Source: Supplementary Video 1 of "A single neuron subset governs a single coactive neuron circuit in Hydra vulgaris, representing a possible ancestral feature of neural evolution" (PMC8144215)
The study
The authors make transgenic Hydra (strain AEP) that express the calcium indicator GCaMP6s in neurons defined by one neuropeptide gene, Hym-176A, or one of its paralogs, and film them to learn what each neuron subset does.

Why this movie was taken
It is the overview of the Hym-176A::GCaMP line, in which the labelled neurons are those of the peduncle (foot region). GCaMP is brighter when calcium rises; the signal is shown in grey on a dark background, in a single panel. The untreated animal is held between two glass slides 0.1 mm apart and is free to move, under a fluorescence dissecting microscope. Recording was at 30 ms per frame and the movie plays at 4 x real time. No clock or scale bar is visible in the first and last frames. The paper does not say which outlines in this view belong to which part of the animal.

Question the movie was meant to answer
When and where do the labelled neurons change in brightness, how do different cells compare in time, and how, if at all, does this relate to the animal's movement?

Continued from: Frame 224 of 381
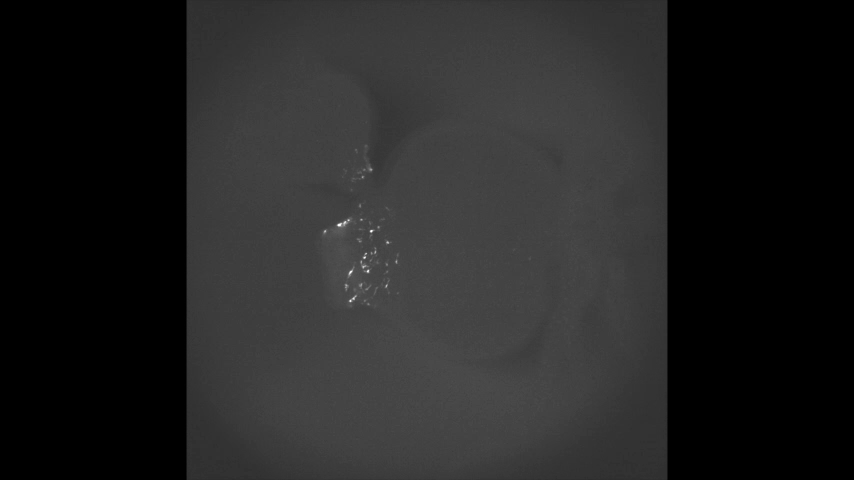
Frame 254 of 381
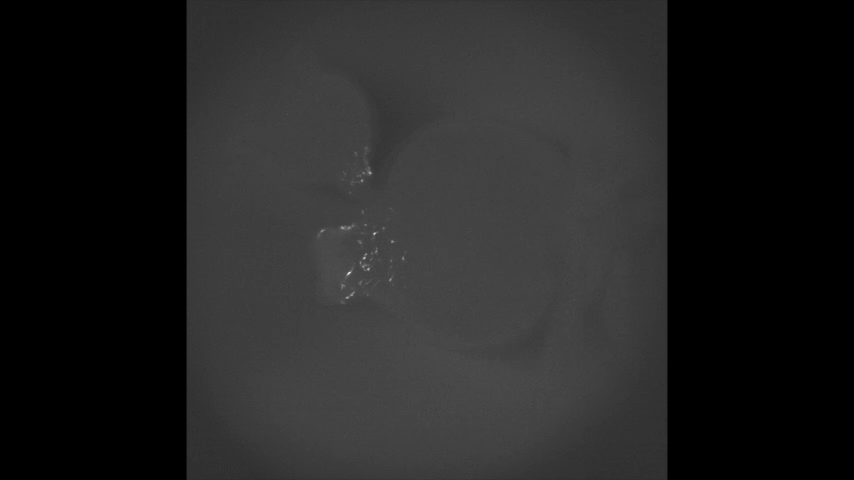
The parent's burst has ended: no new pulse interrupts the fade, and the peduncle relaxes as shared calcium decays. Stalk cells dim gradually and together, from the bright patch by the disc corner to the cells nearest the column, with no clear leader. The gap since the pulse at frame 212 is now longer than any between earlier pulses. The smooth fade, falling to about a third over some 40 frames or about 5 s, is what GCaMP6s decay without further firing would look like.

The bud's neurons do the opposite, brightening together at about frame 247 in the middle of the parent's decline. A loss of illumination is therefore excluded, and the bud's foot circuit is running without the parent's.

The labelled stalk lengthens by roughly another tenth and narrows by about as much. The disc moves outward and the creased upper edge straightens. This reversal of the contraction fits ectodermal muscle losing tension, probably with elastic recoil of the body wall and perhaps circular muscle helping.

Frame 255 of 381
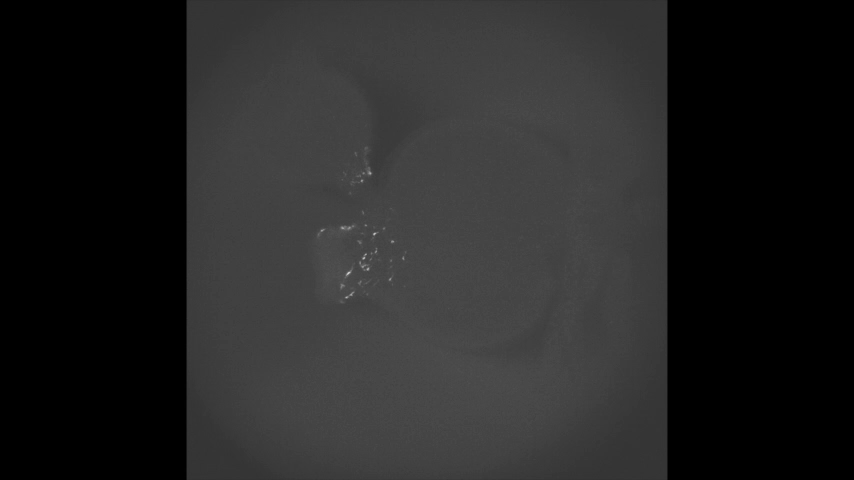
The peduncle neurons and stalk do not visibly change over this single-frame step. The same cells, from the bright patch by the disc corner to those nearest the column, keep their positions and nearly their brightness, with none flaring or going dark. The faintest cells at the column edge and the body outlines look a little different, but the grain of the whole image changes at the same moment, so this is not a calcium event.

A steady view over so short a step fits the gradual relaxation and GCaMP6s decay described before. It rules out an abrupt shared shut-off or a new strong burst here, but cannot show whether sparse firing continues. The bud's neurons also hold their brightness and position, so they show no response as the parent's foot circuit quietens.

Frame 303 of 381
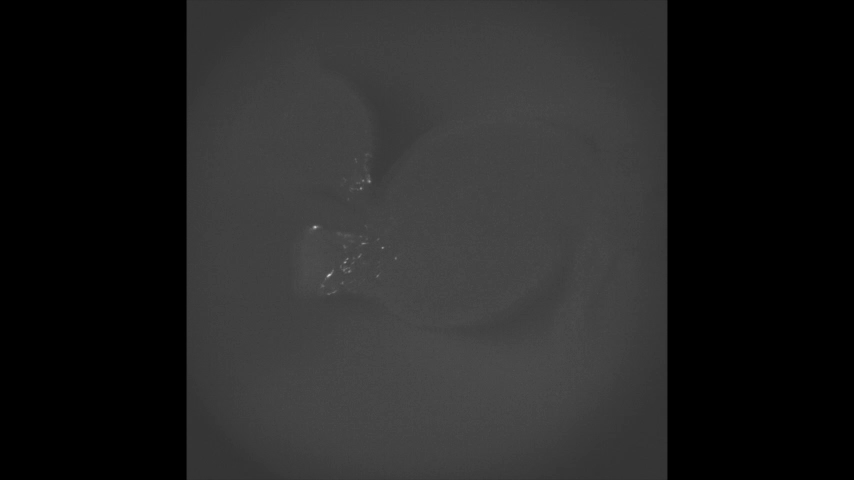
The peduncle keeps relaxing and regains a stalk-like shape as its calcium fades further without a pulse. The basal-disc edge and the labelled cells move gradually outward, so the group lengthens by roughly another tenth and narrows by about a sixth, leaving the foot end flared. The column also looks narrower and longer, its lower edge drawn in and its far edge farther away, so relaxation now probably includes the unlabelled body. Loss of ectodermal tension, elastic recoil and perhaps endodermal circular muscle squeezing the fluid-filled tube would explain this.

Most stalk neurons dim slowly, as expected if firing is over. One spot at the disc corner instead sharpens and brightens gradually, while the patch beside it blurs. That could be one cell active alone, but its slow rise is unlike the burst pulses, so a cell turning edge-on or into focus as the disc spreads is likelier.

The bud's neurons pulse again together at about frame 279, while the parent goes on lengthening. Its foot shifts slightly toward the parent's stalk.

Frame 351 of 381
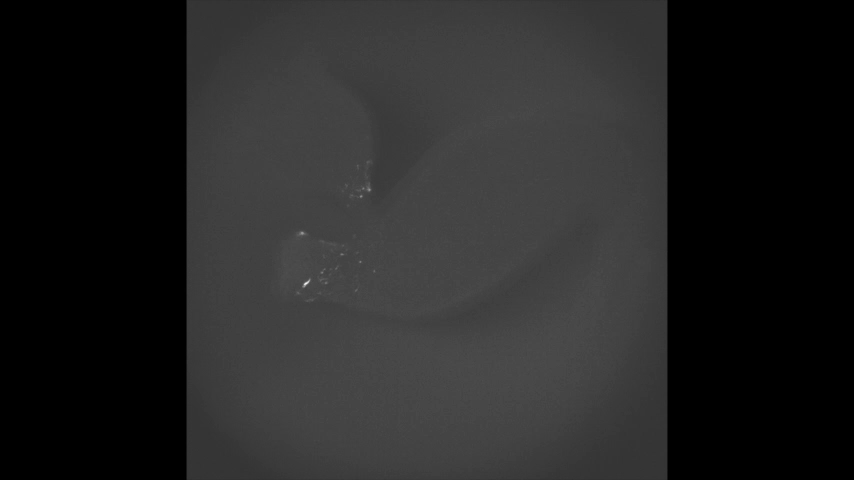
The body column now takes over the lengthening, while the labelled part of the peduncle has nearly stopped stretching. The unlabelled column gradually becomes longer and narrower: its two sides draw together and its far end extends away from the foot. The innermost stalk neurons move outward about as far as the lower bright cell near the disc, so their lengthwise spacing barely changes and the foot is carried outward largely as a unit. Loss of ectodermal tension probably allows this, with elastic recoil or endodermal circular muscle squeezing the enclosed fluid. The side of the disc away from the bud advances most, so a slight bend or roll is also likely.

Most stalk neurons fade a little further without a shared flare, as expected if the burst is over. The lower bright cell instead sharpens and brightens, gradually. Individual firing is possible, but the opposite corner spot softens again, so changing focus could explain both.

The bud's neurons pulse at about frame 315 and begin another pulse at frames 350-351. The parent's stalk answers neither, and its column lengthens straight through them. The bud's foot drifts toward the parent's stalk.

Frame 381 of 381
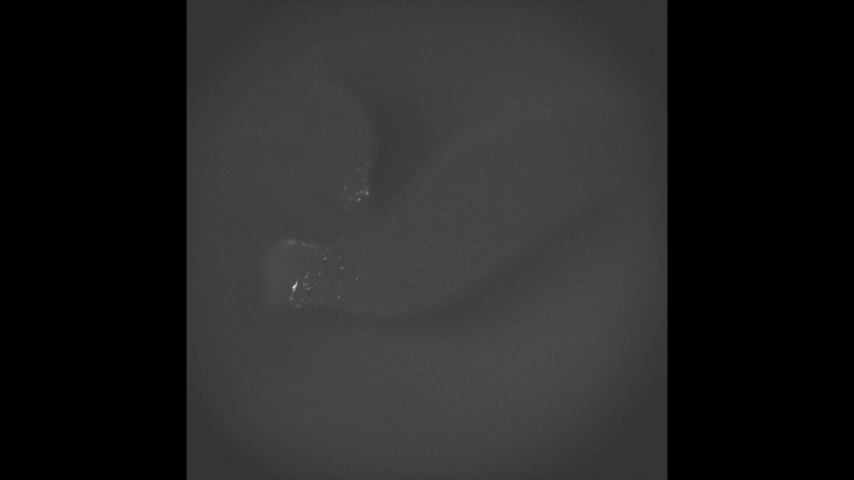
The body column keeps elongating and pushes the foot outward, while the parent's peduncle neurons stay quiet as a group. The column's two sides draw steadily closer together, which fits falling ectodermal tension, with elastic recoil or endodermal circular muscle squeezing the enclosed fluid. The innermost stalk cells and the disc's outer edge advance by similar amounts, but the lower bright cell and the corner spot lag. That cell also swings to lie more across the stalk. The labelled group therefore draws slightly closer together without a calcium rise, so a roll or bulging of the foot is likelier than renewed contraction.

The lower cell stays bright without pulsing; strong reporter expression or its orientation could explain this as well as activity. The bud's neurons crest a few frames into this interval and then fade, completing their latest pulse, while the parent neither pulses nor shortens.

Over the whole movie, the parent's neurons fire as one group in a train of pulses. Early pulses are each followed by a step of shortening, later ones by a pause in relaxation, and lengthening runs free once they stop. Turning has no consistent calcium signature. One burst shows close association in time, not proof that these neurons alone drive the muscle.

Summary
In Hydra, ectodermal muscle shortens the body tube, while endodermal circular muscle and elastic recoil can help lengthen it. The labelled Hym-176A neurons form a net in the peduncle. They are faint in the long animal until frame 9, then brighten together in frame 10, and fast pull-in of the foot follows over the next frames. Calcium then rises and decays in a train of shared pulses starting at about frames 10, 38, 57, 73, 93, 110, 127, 148, 165, 186 and 212. The first pulses each bring a step of shortening, large at first and slight by frame 93, until the column is nearly round. From about frame 130 the stalk lengthens between pulses and pauses after each. After frame 212 no pulse follows, calcium fades smoothly, and stalk and then column elongate to frame 381. The presumed bud's neurons pulse throughout, on a different rhythm.

The authors' close-up of part of this recording at real-time speed holds four frames for each one here, so one frame is about 0.12-0.13 s and the movie covers about 46-51 s. Parent pulses are about 2-3.5 s apart and the burst lasts about 25 s.

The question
The movie answers this well. Labelled neurons across the peduncle brighten and dim as one group, in about eleven pulses between frames 10 and 212. In the close-up most cells reach half of each rise within about 60 ms of one another, with no resolved wave. Most of the first calcium rise comes before most of the movement. Each early pulse is followed by shortening, later pulses by a pause in re-lengthening, and full elongation follows the last pulse. Turning has no consistent calcium signature. With one burst and no muscle signal, the movie shows tight timing, not that these neurons alone drive contraction.

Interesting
1. The presumed bud's foot neurons fire on their own clock. They pulse at about frames 17, 41, 73, 102, probably 127, then 152, 180, 212, 247, 279, 315 and 350, roughly every 3-5 s, and continue after the parent falls silent. A few pulses coincide with the parent's, about as chance could allow. I am confident of the separate rhythm, less sure it is a bud. In other work, late buds begin to contract independently of the parent (PMC13690700). Filming buds of known stage would show when the two rhythms part.

2. The same pulse has different effects at different times: a large shortening at first, little near full contraction, then only a brake on lengthening. Muscle mechanics may explain this, or circular muscle may come to oppose the drive. I am fairly confident of the pattern. Imaging calcium in both muscle layers with these neurons would separate these.

3. One lower cell near the disc stays bright after most others fade (frames 303-381) and does not pulse. It could be separately active, strongly expressing the reporter, or simply turned into focus; my confidence in separate activity is low. A calcium-insensitive reference marker and volumetric imaging would decide.

